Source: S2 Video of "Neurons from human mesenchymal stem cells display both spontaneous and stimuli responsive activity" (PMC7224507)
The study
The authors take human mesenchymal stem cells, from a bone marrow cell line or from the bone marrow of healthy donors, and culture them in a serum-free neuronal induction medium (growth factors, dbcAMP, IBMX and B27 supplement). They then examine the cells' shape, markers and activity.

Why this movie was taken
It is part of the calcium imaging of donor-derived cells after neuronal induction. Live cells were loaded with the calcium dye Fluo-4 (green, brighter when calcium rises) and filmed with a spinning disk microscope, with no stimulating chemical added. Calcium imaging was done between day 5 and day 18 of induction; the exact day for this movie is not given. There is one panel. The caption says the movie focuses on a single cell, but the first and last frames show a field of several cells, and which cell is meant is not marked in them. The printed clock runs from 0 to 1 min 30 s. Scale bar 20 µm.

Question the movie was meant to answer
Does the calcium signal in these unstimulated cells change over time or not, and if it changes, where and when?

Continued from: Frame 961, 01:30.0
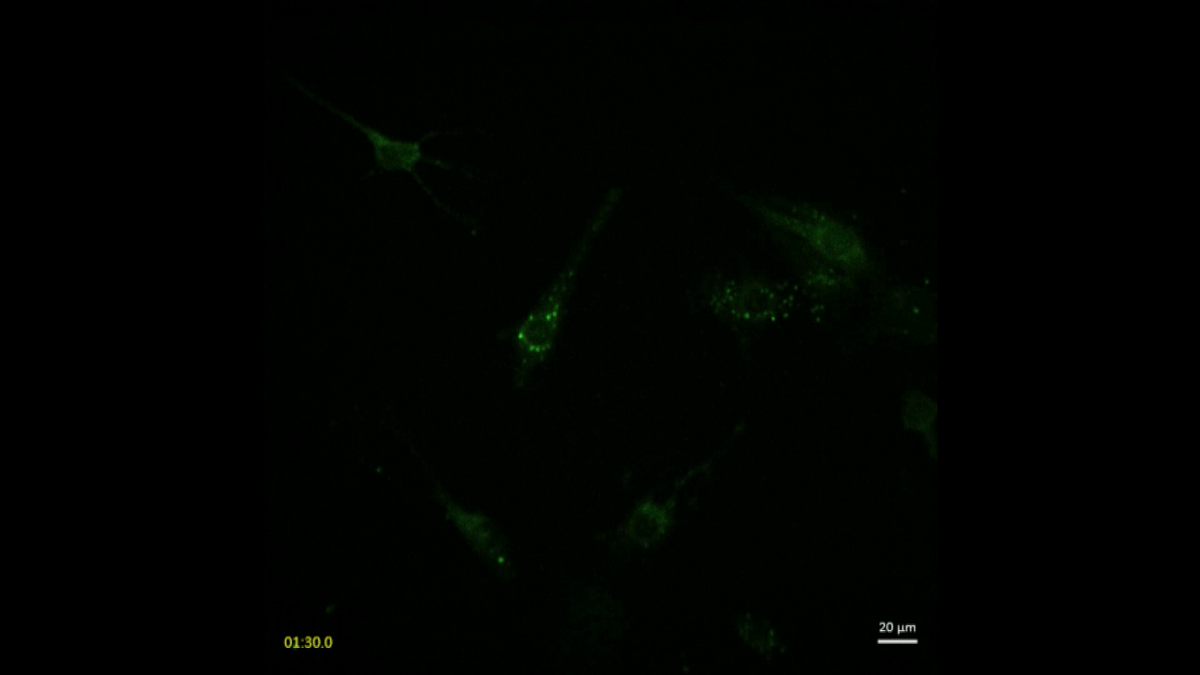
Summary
Cells keep resting cytosolic calcium low by pumping it out or into the ER; release or entry raises it until the pumps recover. These unstimulated cells, derived from mesenchymal stem cells, were active from the start. The punctate spindle-shaped cell was already clearing an apparent earlier rise, settling by about 20 s, and rose again at 57.7 s. A small isolated cell rose at 4.7 s and was at rest by 27 s. The faint flat cell rose at about 26 s and the compact cell at about 30 s; both had recovered by about 44 to 50 s. The multipolar cell first raised calcium in single processes: the middle and upper at 14.5 s, the lower from 31 s, and the long one at 49 s, as a wave moving toward the body at roughly 20 µm/s. Its body then rose from 1:01.4, peaked near 1:06.3 and again near 1:14, and was at rest by 1:18.8. The small edge cell (1:00.5), the flat cell above it (1:03.5) and the elongated cell (1:11, peak 1:21) rose in turn. At 1:30 the elongated, spindle-shaped and edge cells were still recovering, and the faint flat cell was probably starting a second rise. Slow ER release probably explains the long events; the multipolar pair could also reflect firing.

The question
Yes, calcium changed over time without stimulation, in most cells and at different times. This is clear in cell bodies and nuclei (the compact, multipolar, edge, flat, elongated, spindle-shaped and isolated cells) and in the multipolar cell's processes. The faintest cell is answered less firmly. The cells did not rise together, and the cell with a bright spot at one end only faded, as did immobile specks, so lamp or focus changes do not explain the rises. The same study's film of uninduced cells showed mostly gradual fading and no comparable rises, but it is one field of dense cells. Fluo-4 loading can itself provoke slow calcium spikes in some neurons (PMC2835761), so "spontaneous" needs a check with another indicator. Uncalibrated Fluo-4 gives no concentration, and 90 s is too short to establish rhythms. The source, and whether any cell fired action potentials, remains unanswered.

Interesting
First, the multipolar cell's processes raised calcium one at a time, and one wave ran toward the body and stopped there, before the body made two rises that spread outward. Processes may work as separate calcium compartments whose activity sometimes recruits the body. I am fairly sure of the local events and less sure that they triggered the body. Similar local transients occur in oligodendrocytes (PMC7438061), so they do not prove a neuron. Faster imaging, local IP3 uncaging and store depletion would test it.

Second, most cells made one slow event of roughly 15 s or more, while the multipolar body made two about 7.5 s apart. They may use different calcium sources, or be at different stages of induction. I am fairly sure of the contrast, but the pair comes from one cell. Longer recordings with patch clamp, tetrodotoxin or calcium-channel blockers, then staining the same cells, would test this.

Third, neighbours rose in sequence: the faint flat cell then the compact cell, and the edge, flat and elongated cells, 50 to 60 µm apart, over about 10 s. ATP or gap junctions could relay a signal. My confidence is low to moderate, since no signal is seen crossing the gaps and coincidence remains possible. Apyrase or a gap-junction blocker would test it.

